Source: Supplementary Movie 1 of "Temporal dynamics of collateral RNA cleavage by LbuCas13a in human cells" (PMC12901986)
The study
The authors deliver the RNA-targeting CRISPR protein LbuCas13a, together with a guide RNA, into cultured human cells as a ready-made protein-RNA complex, and test what it does to RNA and to the cells. Delivery is by iTOP, a 45 min incubation in a salt- and GABA-containing transfection mixture that is then replaced by medium.

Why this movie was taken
It is the no-target control of a live imaging experiment. Wild-type HAP1 cells (human, chronic myeloid leukaemia derived) received LbuCas13a and a guide RNA against dEGFP, a non-fluorescent EGFP transcript that these cells do not express. A single field is shown: a grey transmitted-light image overlaid with Annexin V (red, marker of early apoptosis) and CellTox Green (green, stains dead cells); overlap looks yellow. 20x objective, one image every 15 min for 20 h; the printed clock runs from 4 h to 24 h post iTOP. No scale bar.

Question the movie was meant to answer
In cells without the target RNA, do cell shape, attachment, Annexin V staining or CellTox Green staining change over time after delivery, and if so when and in how many cells?

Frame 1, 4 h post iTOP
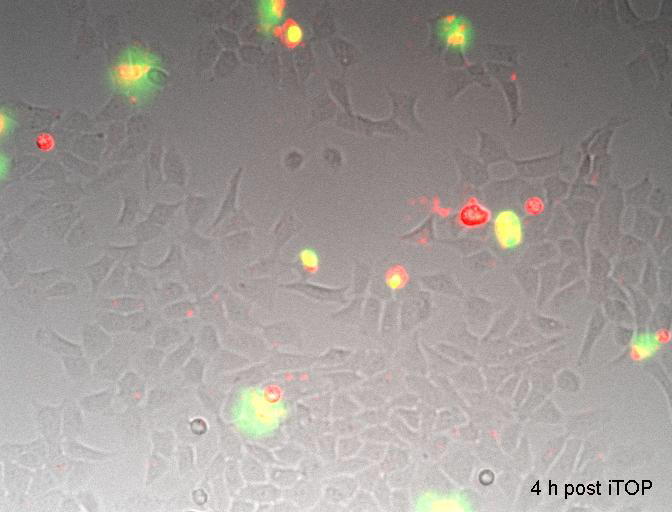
These HAP1 cells are adherent and proliferating, and they carry LbuCas13a bound to a guide RNA whose target they do not express. Cas13a normally keeps its RNase site inactive until the guide pairs with a matching transcript. Once activated, it can cut that transcript and, as other work shows, bystander RNAs too. Without dEGFP RNA the complex should stay idle, so this control tests whether delivery plus an unactivated nuclease harms cells. Annexin V reports phosphatidylserine exposed on the outer membrane leaflet, while CellTox Green reaches DNA only after the membrane becomes permeable. Annexin V alone therefore suggests early apoptosis, and both together a dead cell.

At 4 h most of the population looks healthy: well over a hundred cells lie flat, polygonal or spindle-shaped, in contact with neighbours around a few open areas, and lack clear staining. Roughly fifteen bodies or clusters are labelled, several rounded and Annexin V-positive only, more carrying both markers. Hazy CellTox patches are probably dead cells or clumps above the focal plane. This death predates filming, and may reflect the hyperosmotic iTOP step or ordinary culture loss; one frame cannot separate these. Faint Annexin V specks among flat cells are probably membrane debris.

Three more cells, beside the lower hazy patch, below it and at the lower right, are round and essentially unlabelled; they could be in mitosis, poorly attached, or stressed. Two small, compact, unlabelled cells lie apart in the central gap, barely spread.

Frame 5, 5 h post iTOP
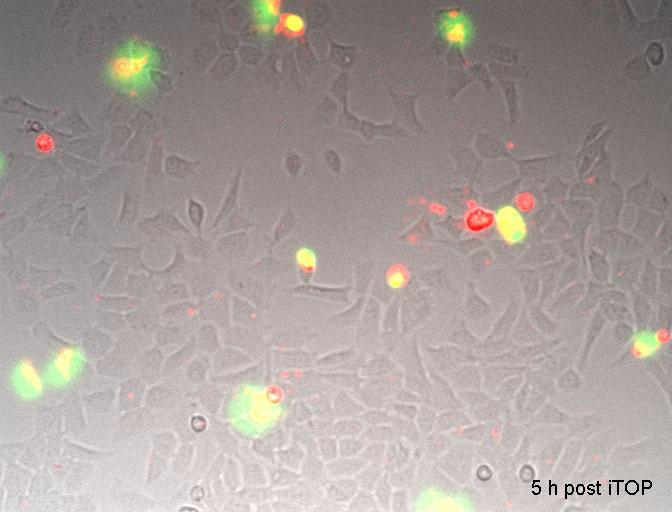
The attached HAP1 population stays alive and active over this hour, with no flat cell clearly becoming Annexin V- or CellTox-positive. The most obvious change is not new death: two double-positive bodies near the left edge travel together across the living cells, farthest in the last 15 min. They were already labelled when they came into view, so they are probably loose dead cells carried by the medium, and counting them as new deaths would overstate toxicity.

The two unlabelled cells in the central gap change outline only slightly and stay small and compact, so they are not spreading as fresh daughters usually do; weak attachment is at least as likely. The three round cells seen at 4 h also stay round without dividing. A few other unlabelled cells newly look round or compact, including one at the upper right, one at the lower right and a dark spindle-shaped one at the left-hand colony's edge. Mitotic rounding is plausible, but early detachment is not excluded.

Several Annexin V-only bodies stay CellTox-negative, so their membranes still appear to exclude the dye an hour on.

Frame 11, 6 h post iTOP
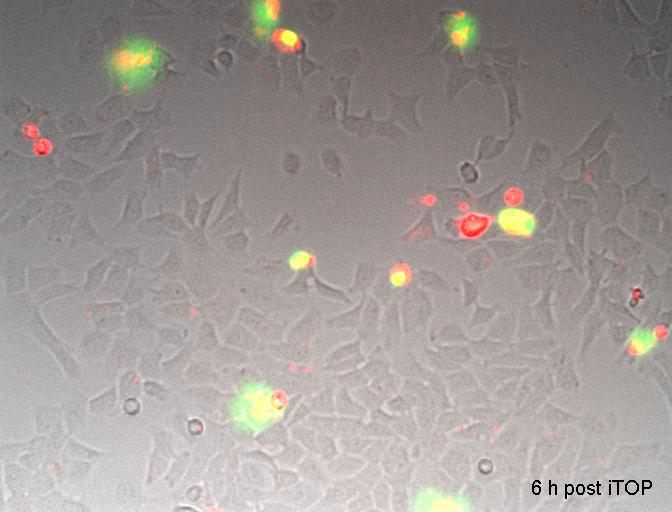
The HAP1 population keeps cycling after delivery: at least eight attached, unlabelled cells divide over these roughly 90 min. The spindle-shaped cell at the left-hand colony's edge rounds, pinches in two and yields spreading daughters within about 45 min; a nearby cell and the one below the central double-positive body do the same, and others divide along the top, below the lower hazy patch and at the lower right. The compact upper-right cell also divides, so mitosis rather than detachment explains most of the rounding left open earlier. Working spindles, cytokinesis and re-adhesion argue against general RNA loss from an idle Cas13a.

Death continues at a low rate. A small, dark, irregular body near the left edge, unlabelled at 5 h, gains Annexin V beside an already positive one. Late in the interval a cell near the right edge shrinks and blebs, then binds Annexin V within about 15 min. Neither shows CellTox, fitting early apoptosis, with phosphatidylserine exposed before the membrane leaks; the trigger is unknown. The drifting double-positive pair has gone, supporting loose dead cells.

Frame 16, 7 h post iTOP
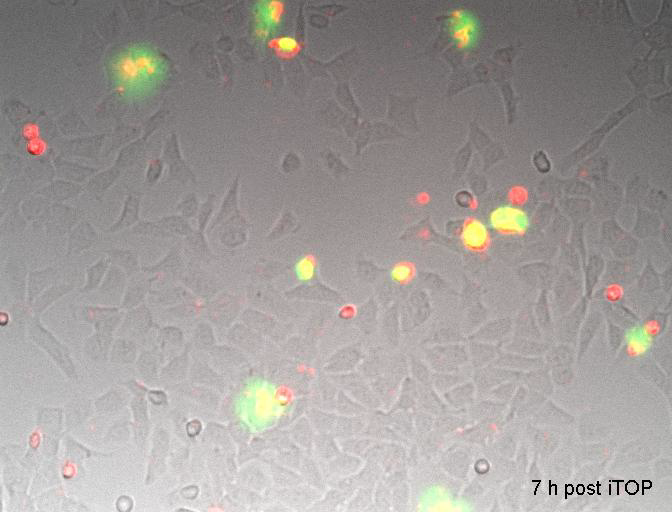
Apoptosis now runs through both stages while the HAP1 population keeps dividing. The large Annexin V-only cell beside the elongated double-positive body rounds up over the hour, then gains strong CellTox in the last 15 min. Its membrane has failed, so its DNA is exposed: probably secondary necrosis, since no phagocytes clear dying cells in this culture. The right-edge cell that blebbed earlier condenses into a smooth Annexin V-positive sphere but still excludes CellTox, so this second step can lag by at least an hour.

At least three more cells, one central and two at lower left, contract and bleb, then bind Annexin V within about 15–30 min. Death has risen slightly but remains scattered among intact neighbours, which argues against a synchronous response.

At the top, one rounded cell elongates, splits and re-spreads as two. Other cells round up unlabelled, probably for mitosis. The three cells that were already round at 4 h are still round and undivided more than three hours later, without clear new staining. That is much longer than the roughly 45 min of their dividing neighbours, so mitotic delay or poor attachment could explain them.

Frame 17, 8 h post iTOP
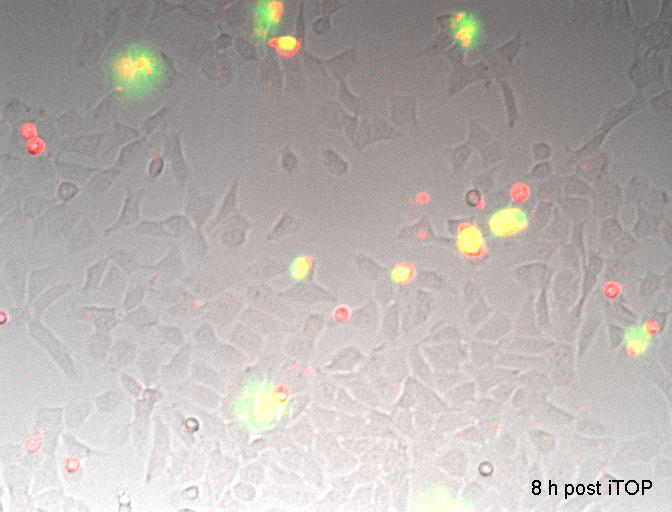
The HAP1 population spends this hour mainly progressing through division and early apoptosis, and I see no clear new CellTox-positive cell. The unlabelled round cell in the upper-right gap is replaced by two adjacent, spreading cells, so its rounding was mitotic. At the bottom left, another round cell is now constricted in the middle, probably in cytokinesis, and a cell in the left-hand colony has newly rounded, perhaps to enter mitosis.

The central cell that recently bound Annexin V changes from a dark, uneven body to a smooth sphere yet still excludes CellTox, as the right-edge cell did. Blebbing driven by actomyosin has probably ended, with the membrane still sealed. The two lower-left apoptotic cells also remain CellTox-negative, so the slight rise in death seen earlier has not accelerated.

Three round cells present since 4 h persist without dividing or clearly staining. About four hours is far beyond the rounding time of the dividing neighbours, making mitotic arrest or weak attachment more plausible than simple slowness, but they show no sign of death yet.

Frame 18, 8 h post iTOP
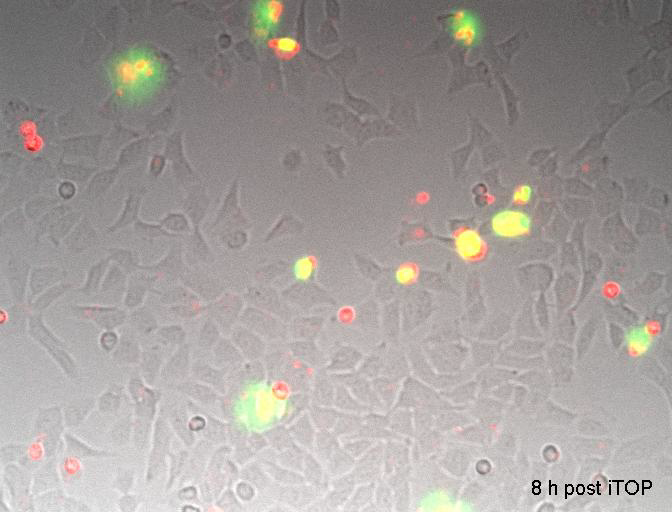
Late apoptosis and cell division both advance within this part of the hour. The Annexin V-only sphere above the elongated double-positive body shrinks into an irregular, lobed remnant and gains strong CellTox, so its membrane has now failed and its DNA is accessible. This is probably secondary necrosis again. The right-edge, central and lower-left apoptotic cells still exclude CellTox, so the time from phosphatidylserine exposure to leakage varies widely between cells, nearly two hours or more at the right edge.

Beside that remnant, an unlabelled cell that had rounded only about 30 min earlier becomes two similar round bodies in contact, most likely through cytokinesis at the normal pace. The small Annexin V body next to it was already there. The cells that have been round since 4 h are different ones and remain undivided. The constricted bottom-left cell is replaced by flat cells, consistent with finished division.

Several attached cells newly round up unlabelled, at the top, left of centre and lower right, probably entering mitosis. No flat cell clearly begins dying.

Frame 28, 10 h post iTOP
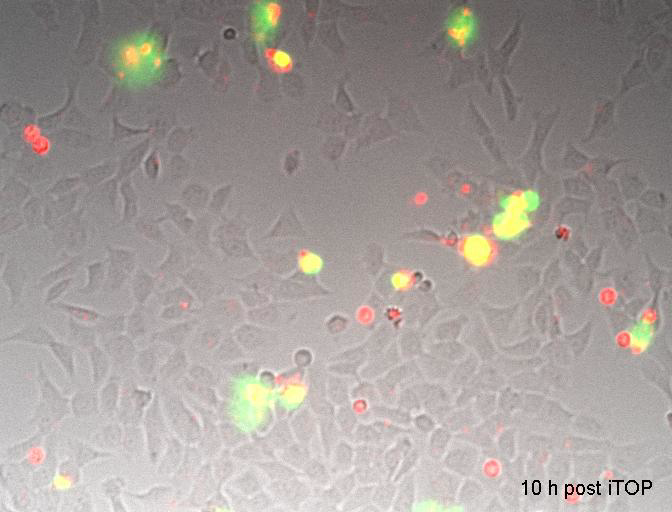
Apoptosis picks up in the HAP1 population, but it remains asynchronous and most cells stay flat and unlabelled. At least four attached cells (two central, one right of the double-positive cluster, one beside the right-edge dead body) contract, bleb, then bind Annexin V within about 15–45 min. This order fits caspase-driven contraction and phosphatidylserine exposure before leakage, though caspases are not imaged.

A fifth death follows another route: the lower-right cell, round and unlabelled since 4 h, stays so until about 9.5 h, then its outline turns irregular and it binds Annexin V about 15 min later, without fragmenting. Death after a stalled mitosis is possible. Another cell that had been round since 4 h, beside the lower hazy patch, instead flattens without dividing. In other cells, mitotic arrest can end in either death or exit without division (PMC3006339), but nothing here confirms that these two were in mitosis.

The Annexin V sphere beside the lower hazy CellTox patch gains CellTox early on. One lower-left apoptotic cell does so in the last 15 min, about three and a half hours after labelling.

Division continues: a left-colony cell and one beside the cluster round, split and re-spread. Without a target, background apoptosis or delivery stress could explain the deaths.

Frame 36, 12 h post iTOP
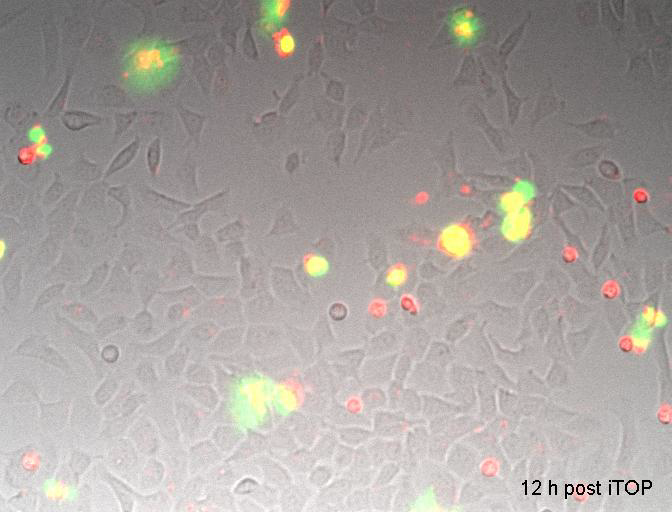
The HAP1 population keeps dividing, and new apoptosis falls to about two cells in roughly two hours, so the earlier increase has not spread. A dark, shrunken cell at the right edge binds Annexin V early on. Later, near the upper right, an unlabelled round cell appears as two touching bodies, one Annexin V-positive, then as a single positive sphere within about 30 min; it could be a fragmenting cell or a division in which one daughter dies.

Older deaths progress. One of the cells blebbing at 10 h becomes a smooth Annexin V-only sphere and another a sphere with a small attached bleb. In the left-edge Annexin V pair, the cell that was labelled just after 5 h gains CellTox within about 15 min and separates into lobes, so its membrane held for about six hours; its partner, labelled even earlier, stays sealed. One right-edge body also becomes CellTox-positive.

The paired round cells beside the central double-positive body flatten, supporting division. At upper centre another cell rounds, splits and re-spreads within about 45 min, showing that its division machinery still works. Two more cells newly round up unlabelled.

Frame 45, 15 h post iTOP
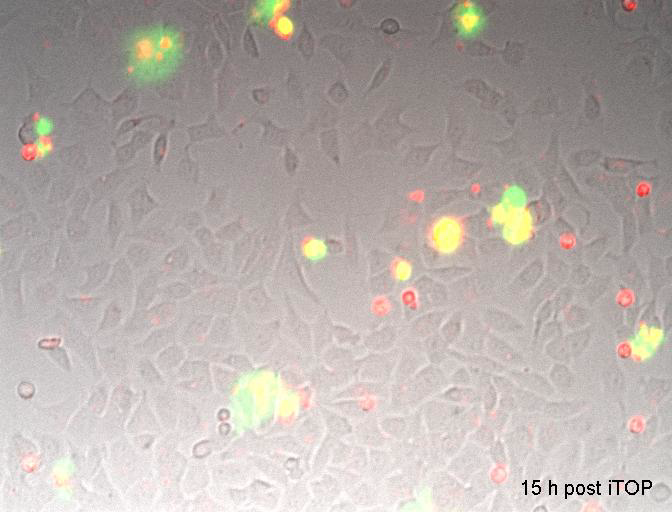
The HAP1 population is still mainly dividing, with only two clear new deaths over this interval. The round cell in the central gap splits into two small bodies that elongate and flatten. Two upper-left cells round, split and disappear into the flat layer, as expected after re-spreading. Beside the lower hazy CellTox patch, a compact cell has just become two touching round bodies, probably daughters. Mitotic entry, cytokinesis and re-attachment therefore still work about half a day after delivery, again fitting an idle Cas13a.

At the top right, a dark, contracted cell binds Annexin V within about 15–30 min, without CellTox. At the left, a flat cell breaks into dark blebs within 15 min, pulls together into a narrow, refractile body and binds weak Annexin V 15 min after that. This is the usual apoptotic order, with contraction and blebbing before phosphatidylserine exposure.

I see no clear new CellTox entry. The two central Annexin V-positive cells, labelled at about 7.5 and 10.5 h, remain sealed, extending the range of slow leakage. New unlabelled round cells, including one at the top, could be entering mitosis, but their fate is still open.

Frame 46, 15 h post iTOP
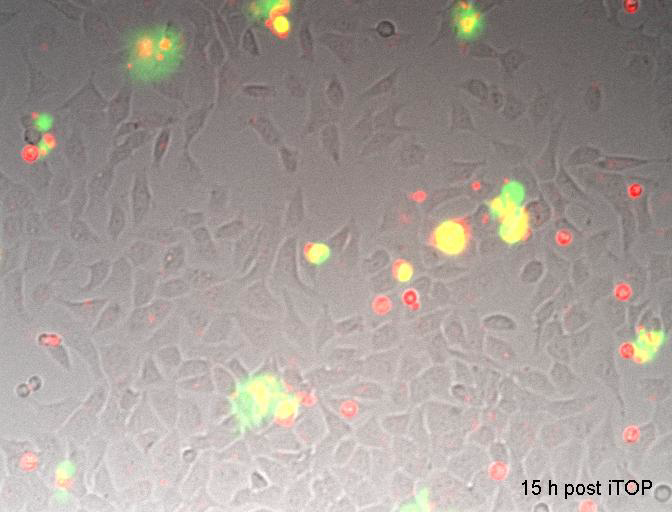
The HAP1 population stays mostly alive and dividing over this part of the hour, while one recent death advances. The unlabelled round cell at the lower left becomes two small, touching round bodies without Annexin V or CellTox, probably through cytokinesis. The round pair beside the lower hazy CellTox patch is no longer visible as round bodies, only flat cells remaining there, consistent with daughters re-spreading. The top round cell persists unlabelled and undivided, so slow mitosis and weak attachment both remain possible.

The narrow, refractile left-hand cell that had just blebbed now carries much stronger Annexin V and stays contracted, as expected when phosphatidylserine exposure follows contraction while the membrane still excludes CellTox. A dark cell in the upper-left dead cluster also becomes more compact, but stays unlabelled, so its fate is open.

I see no clear new CellTox entry: the two central apoptotic cells labelled at about 7.5 and 10.5 h remain sealed. Death stays sporadic, again without a population-wide response.

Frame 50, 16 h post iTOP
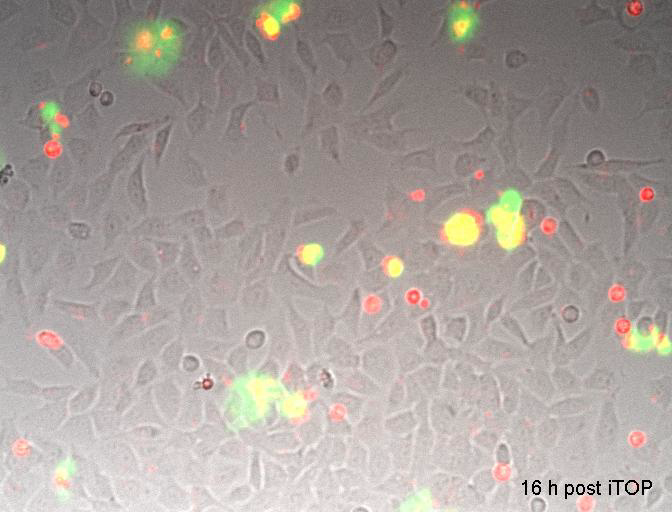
The HAP1 population passes through a burst of division while a few cells start apoptosis. Right of centre, an oval cell rounds, splits and begins re-spreading within about 45 min. A neighbour below the double-positive cluster stays round slightly longer, then yields two flattening daughters. In the upper left, a round cell becomes two bodies in the last 15 min. The long-rounded cell at the top becomes what look like two elongating cells, favouring slow mitosis over weak attachment. At least four other cells newly round up unlabelled.

Left of the lower hazy CellTox patch, a rounded cell turns dark and fragmented, then binds Annexin V about 15 min later. Dark, blebbing cells to the right of that patch and at the left edge are still unlabelled, perhaps seen before phosphatidylserine exposure. The narrow left-edge cell strengthens its Annexin V signal, further supporting apoptosis.

I see no clear new CellTox entry. Death rises slightly, but scattered onset among dividing neighbours fits sporadic loss better than Cas13a activation.

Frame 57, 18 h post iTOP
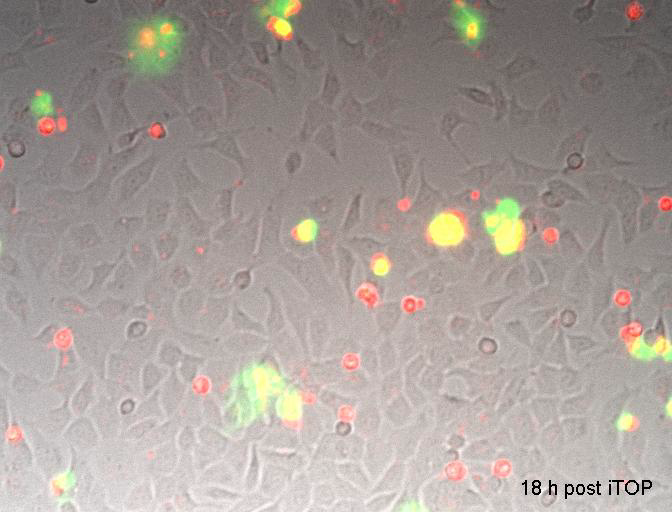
Apoptosis rises again in the HAP1 population, with five clear new Annexin V-positive cells and a probable sixth, while neighbours keep dividing. The dark, blebbing cells right of the lower hazy CellTox patch and at the left edge bind Annexin V within about 15–30 min, confirming that contraction precedes phosphatidylserine exposure. A lower-right cell repeats this order; an upper-left cell is already dark and contracted when its label appears. Beneath the central double-positive body, a neighbour breaks into dark blebs against an older, intact Annexin V sphere and becomes positive about 15 min later. In the right-edge cluster, a second Annexin V-positive body appears against an older one, probably another such death.

The narrow left-edge cell rounds into a sphere, completing its apoptotic course. One lower-right Annexin V sphere gains CellTox within about 15 min, nearly seven hours after labelling and the first clear leakage in several hours.

The round cell above the hazy patch splits and flattens within about 30–45 min, and the upper-left daughters re-spread. Two right-hand cells stay round and unlabelled throughout, as does one nestled in the right-edge cluster, suggesting mitotic delay or weak attachment. Deaths remain scattered, so slow background loss or delivery stress still fits better than population-wide Cas13a activation.

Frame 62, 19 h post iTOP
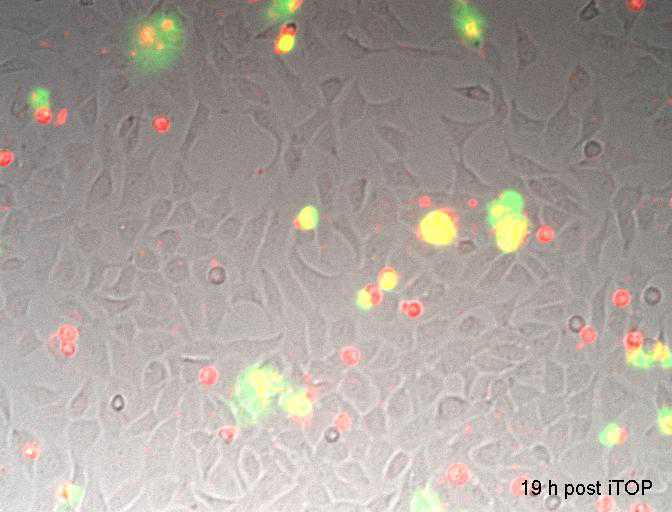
Division and sporadic apoptosis continue side by side in the HAP1 population. Both right-hand cells that I read as delayed remain round, undivided and unlabelled, now more than three hours after rounding, and so does the one in the right-edge cluster; mitotic arrest or weak attachment is likelier than simple slowness. A different right-hand cell, which rounded only about 30 min before, splits early in the hour and flattens within about 30 min, so mitosis runs at normal speed next to them. At the left, another round cell divides and re-spreads, and a cell left of the hazy CellTox patch rounds and splits late on.

Two new deaths are clear. Beside one persistent right-hand round cell, a dark, contracted neighbour binds Annexin V within about 15 min, then rounds with a small bleb. Below the hazy patch, a cell fragments into blebs and binds Annexin V just as quickly. A dark body touching the left-hand Annexin V cell also becomes positive, perhaps a third death or a fragment.

Beneath the central double-positive body, CellTox appears in the blebbing Annexin V-positive cell or the older sphere against it, so one membrane has failed. Most cells remain flat and unlabelled, so there is still no population-wide response.

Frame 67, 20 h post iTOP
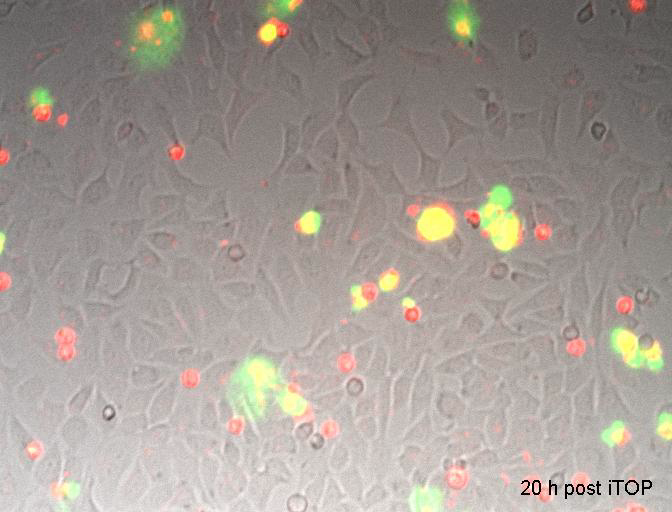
The HAP1 population keeps dividing, while older apoptotic cells now lose membrane integrity more visibly than in recent hours. At the right-edge dead cluster, an Annexin V-positive cell gains strong CellTox within about 15 min. The central apoptotic cell below the paired dead bodies develops a small CellTox-positive part, suggesting that leakage has begun there or in an adjoining fragment.

Two new deaths are clear. Between the two large double-positive clusters, a dark, blebbing body appears and binds Annexin V within about 15 min, repeating the usual contraction-then-exposure order. At the top, a dark body against an old double-positive corpse condenses into an Annexin V-positive sphere. Labelled bodies appearing at the left and bottom edges may have drifted in, so I would not count them.

At the right, the round cell beside an Annexin V sphere splits and starts flattening. An upper-right cell rounds and yields two bodies about an hour later. Others newly round up, including one below the right-hand cluster. Both long-delayed right-hand cells remain undivided and unlabelled, and cells left of centre and below the hazy patch have now stayed round for about two hours as well. Their dividing neighbours argue against a general block in mitosis.

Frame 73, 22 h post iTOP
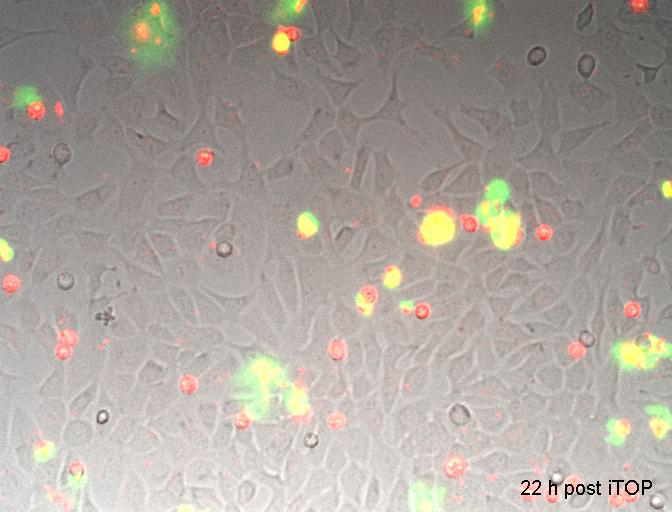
The HAP1 population goes through another cluster of divisions over these roughly 90 min, with only one clear new death. The round cells below the right-hand double-positive cluster, right of the hazy CellTox patch and at the bottom split and flatten, mostly within 30–45 min, so cytokinesis and re-adhesion still work at about 22 h. At least five more cells newly round up unlabelled, at the upper right, the left and the lower right, probably entering mitosis. Of two small round bodies below the hazy patch, one rounded recently and disappears into the flat layer; the other has been round for about four hours and stays so.

One of the two long-delayed right-hand cells, round since about 16 h, flattens again without a visible division, as after mitotic slippage or delayed re-attachment. The other, and a round cell left of centre, remain undivided and unlabelled.

At lower left, a dark, blebbing cell binds Annexin V within about 15 min. Nearby, an older Annexin V-positive cell gains CellTox just as quickly, more than 13 h after labelling, so its membrane has failed. A fragmented cell at the left is still unlabelled and may be starting apoptosis. Death is still scattered among dividing neighbours, as expected if Cas13a stays idle.

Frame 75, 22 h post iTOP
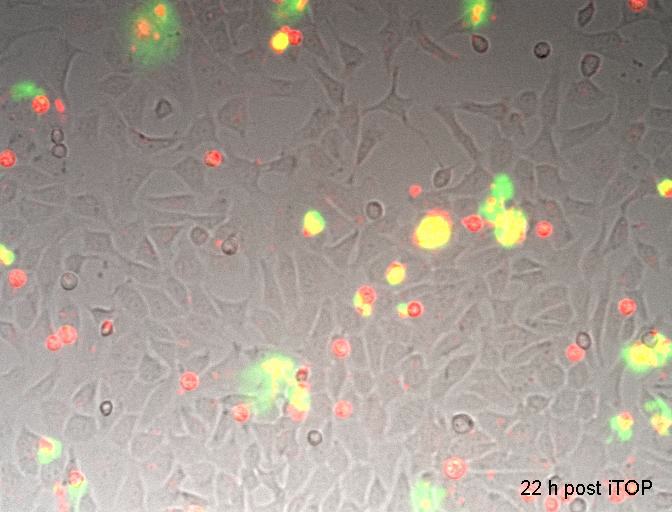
Two apoptotic deaths come into view in the HAP1 population within about 30 min, while neighbouring cells keep entering and completing mitosis. The fragmented cell at the left binds Annexin V within about 15 min and then compacts, settling its open fate as early apoptosis. At the right margin of the lower hazy CellTox patch, a dark, irregular body with Annexin V appears and condenses equally fast. Its contraction was not caught beforehand, so either a cell dying there or a fragment released from the dead clump is possible. I see no clear new CellTox entry.

The round cell at the upper left becomes two touching unlabelled bodies, probably through cytokinesis. At least three cells newly round up, at the top, in the central gap and above the central double-positive clusters, probably for mitosis. The long-delayed right-hand cell is still undivided after more than six hours, and round cells below the hazy patch and left of centre have been so for over four, so mitotic arrest or poor attachment is now likelier than simple slowness. They bind no clear Annexin V and exclude CellTox, so they show no death yet.

